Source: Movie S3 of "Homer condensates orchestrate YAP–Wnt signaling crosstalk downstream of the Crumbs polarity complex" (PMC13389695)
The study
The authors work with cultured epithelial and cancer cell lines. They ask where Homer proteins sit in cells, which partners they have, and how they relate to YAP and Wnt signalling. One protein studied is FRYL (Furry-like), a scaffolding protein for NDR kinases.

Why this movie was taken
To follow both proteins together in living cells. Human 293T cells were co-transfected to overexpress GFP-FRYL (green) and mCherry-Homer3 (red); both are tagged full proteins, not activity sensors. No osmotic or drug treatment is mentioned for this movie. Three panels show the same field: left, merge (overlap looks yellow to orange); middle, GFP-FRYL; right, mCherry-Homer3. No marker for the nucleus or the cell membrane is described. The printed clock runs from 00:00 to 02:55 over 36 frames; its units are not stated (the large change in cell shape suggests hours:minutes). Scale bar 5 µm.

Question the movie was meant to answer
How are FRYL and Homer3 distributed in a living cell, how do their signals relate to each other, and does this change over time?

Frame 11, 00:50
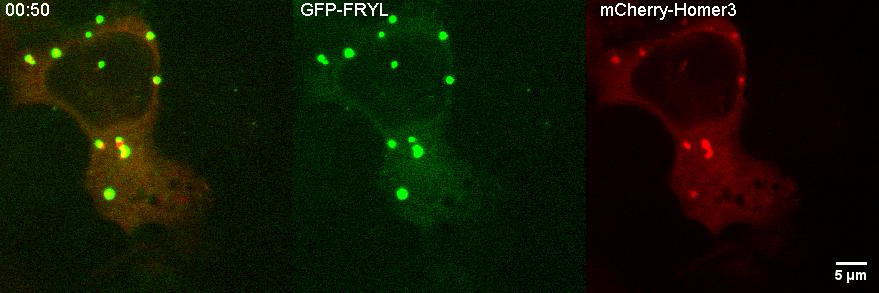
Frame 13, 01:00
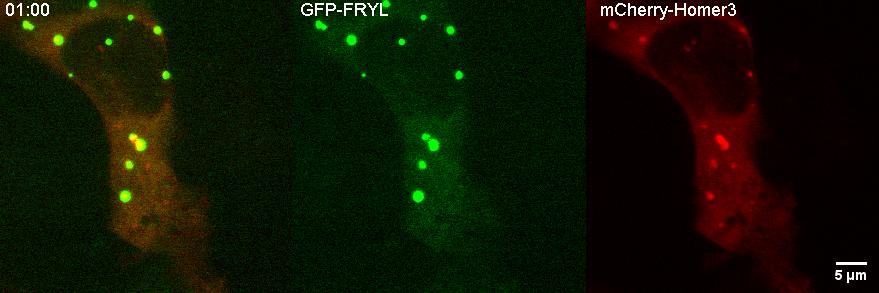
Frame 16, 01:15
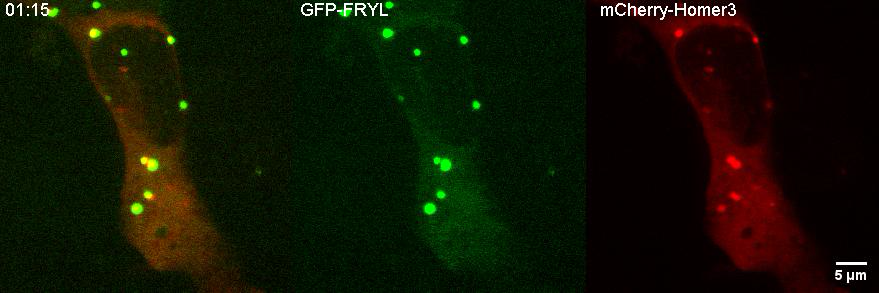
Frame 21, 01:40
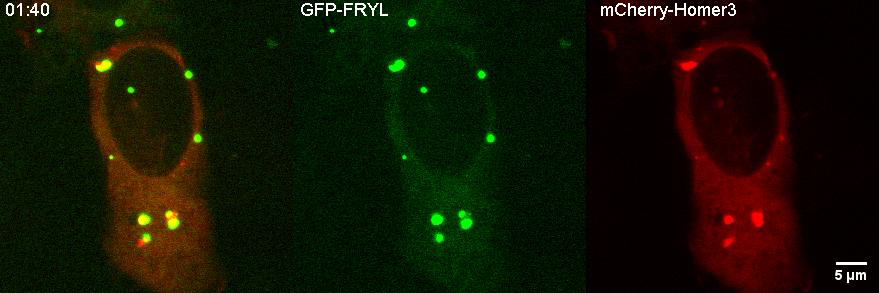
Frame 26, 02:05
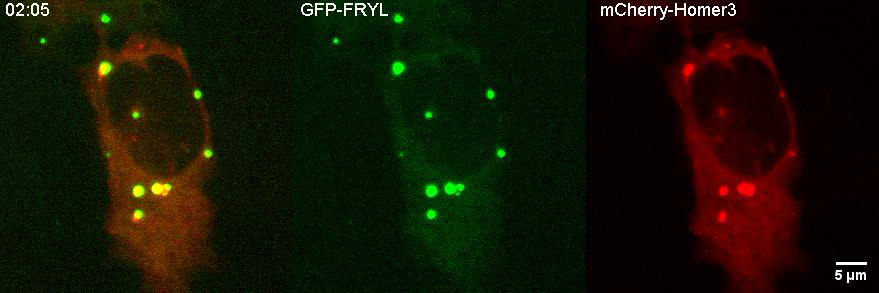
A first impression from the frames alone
Homer3 forms one continuous domain across FRYL lobes that never become one sphere. Seen: from 00:50 a single bent, then rod- or block-shaped Homer3 domain spans a large and a small FRYL lobe. A third small lobe resolves from about 01:30. The lobes stay distinct to 02:55 through turning, cell stretching and near contact with a neighbour, although the large lobe itself arose by apparent fusion. Known: Homer proteins bind proline-rich ligands through EVH1 and multimerise through the coiled coil. Inference: Homer3-rich material could be a separate phase or gel that glues FRYL domains together while blocking their mixing. The opposite arrangement, Homer3 collecting passively in a cleft between aged FRYL solids, is also possible.

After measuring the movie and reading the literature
Homer3 spans FRYL droplets that never round up
In one living cell, one of three measured contacts between FRYL droplets stayed lobed for about two hours with Homer3 running across it, while the other two merged, but the movie cannot show whether Homer3 holds the lobes together or keeps them apart.

The limits come first. This is one cell, one plane and three measured droplet contacts. FRAP of the cluster, volumes, FRYL-only live imaging and Homer3 mutants are not available. A test I added, asking whether red could simply follow the two green lobes after blur and shift, was inconclusive: it explains 77-90% of red variance in frames 11-23, and its residual does not peak consistently at the neck.

What is seen is still worth describing. Two FRYL droplets become one large lobe by frame 12, with an area that fits merger (188-196 px against 200 expected). A small FRYL lobe stays attached to it from frame 11 to frame 36, 125 minutes on the clock, without making one sphere. One Homer3 domain crosses the pair in nearly every frame. Red exceeds both lobe centres at the green neck in 13 of 25 frames: 7 of 8 early, 6 of 17 late. Late frames are poor evidence because red saturates; the block shape is partly for that reason. The 'third lobe' is bright in Homer3 and dim in FRYL, and hinted at by frame 9. A second droplet, lower left, carries a Homer3-rich cap whose offset exceeds the channel shift.

Merging also occurs. The upper-left pair touches at frame 20 (aspect ratio 1.84) and reaches 1.10 at frame 26 with the expected area, though it rebounds to 1.40 before settling. So 1 of 3 contacts stalls and 2 of 3 merge. Homer3 also spans the merging pairs at upper-left frame 21 and large-lobe frame 10, so a Homer3 bridge is not sufficient to stop merging. Yet those pairs lack the clear FRYL-poor gap of the stalled one, so they do not disprove that such a gap matters. The reader's glue-and-block mechanism is untested, not refuted.

The most economical account is slow coalescence of poorly mobile, uneven condensates. The paper reports about 10% mobile FRYL and 36% mobile Homer3, and shows lobed Homer2/3 clusters without added FRYL (Fig. S8D,F). Fig. 5B prints the first minutes of this cluster but discusses only colocalisation. No FRYL appears in the three other movies opened, and none shows a lasting doublet.

The nearest opened work outside the source covers arrested merging by long-lived bonds (PMC11788481), oligomer-driven immiscibility (PMC11230906) and docking without merging (PMC10978804). What remains new is one FRYL/Homer3 example, not found elsewhere in seven searches.

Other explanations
(a) Homer3-rich material glues lobes and blocks their mixing: about 20%. For: in the arrested contact red peaks where green is dim in 7 of 8 early frames, and both merging contacts lack such a clear green gap (neck G 248-251 in upper-left frames 20-21; 188 then 255 in large-lobe frames 9-10). So 1 of 1 contacts with a clear FRYL-poor gap stalled and 2 of 2 without it merged. This favours (a), and my merging pairs therefore do not refute it. Against: continuous red also spans pairs that merge (upper-left frame 21, large-lobe frame 10), so a bridge alone is not sufficient; at upper-left frame 20 the red dips (179/156/228). The null fit shows no stable junction excess. One case cannot establish cause.
(b) Passive Homer3 in a cleft between aged FRYL solids: about 10%. For: FRYL barely recovers in FRAP. Against: two FRYL contacts merge with areas fitting kept volume.
(c) Stacking, tumbling between exposures, or misregistration explains the whole arrangement: about 10%. It explains part: frames 19 and 22 have a 1.5 px whole-cell red shift in y, and the null fit with shifts does fairly well. Against: the arrangement recurs as the cluster turns.
(d) Bleed-through: unlikely; equally saturated green lobes differ in R/G (0.34 and 0.79, frame 9).

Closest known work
Nearest: PMC13389695 (opened), same cells and cluster; Homer fusion, low mobility and lobed Homer2/3 are shown. Left as new: one FRYL contact staying lobed for about two hours, with uneven FRYL and Homer3.
PMC11788481 (opened, passages): simulated kinetic arrest of droplet merger by long-lived bonds; same idea, other proteins.
PMC11230906 (opened, opening passages): oligomerisation lowers miscibility and gives multiphase condensates in living cells; synthetic scaffolds.
PMC10978804 (opened, passages): P-bodies dock on stress granules without merging; RNA granules.
PMC10322149 (opened, passages): Homer3 follows actin bundles apart from PSD-95, in vitro.
PMC10611757 (opened, passages): Tau slows Homer-containing PSD condensates in vitro; no Homer3 bridge.
PMC8238508, PMC7918469, PMC8316449 (abstracts only): surface condensates, multilayered or size-conserved models.

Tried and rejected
My earlier argument that merging pairs refute a Homer3 block: withdrawn, because those pairs lack a clear FRYL-poor gap. They show only that a bridge is not sufficient.
Two-lobe null with blur and shift: inconclusive.
Fixed misregistration: cap offsets exceed the outline shift and differ in direction, but frames 19 and 22 do carry a channel shift.
Bleed-through: rejected. 
Late red profiles: unusable for neck excess because red saturates.
Movie S5 doublet compacting: judged by eye only, not measured. Movies S2 and S4 are different sorbitol-driven states.

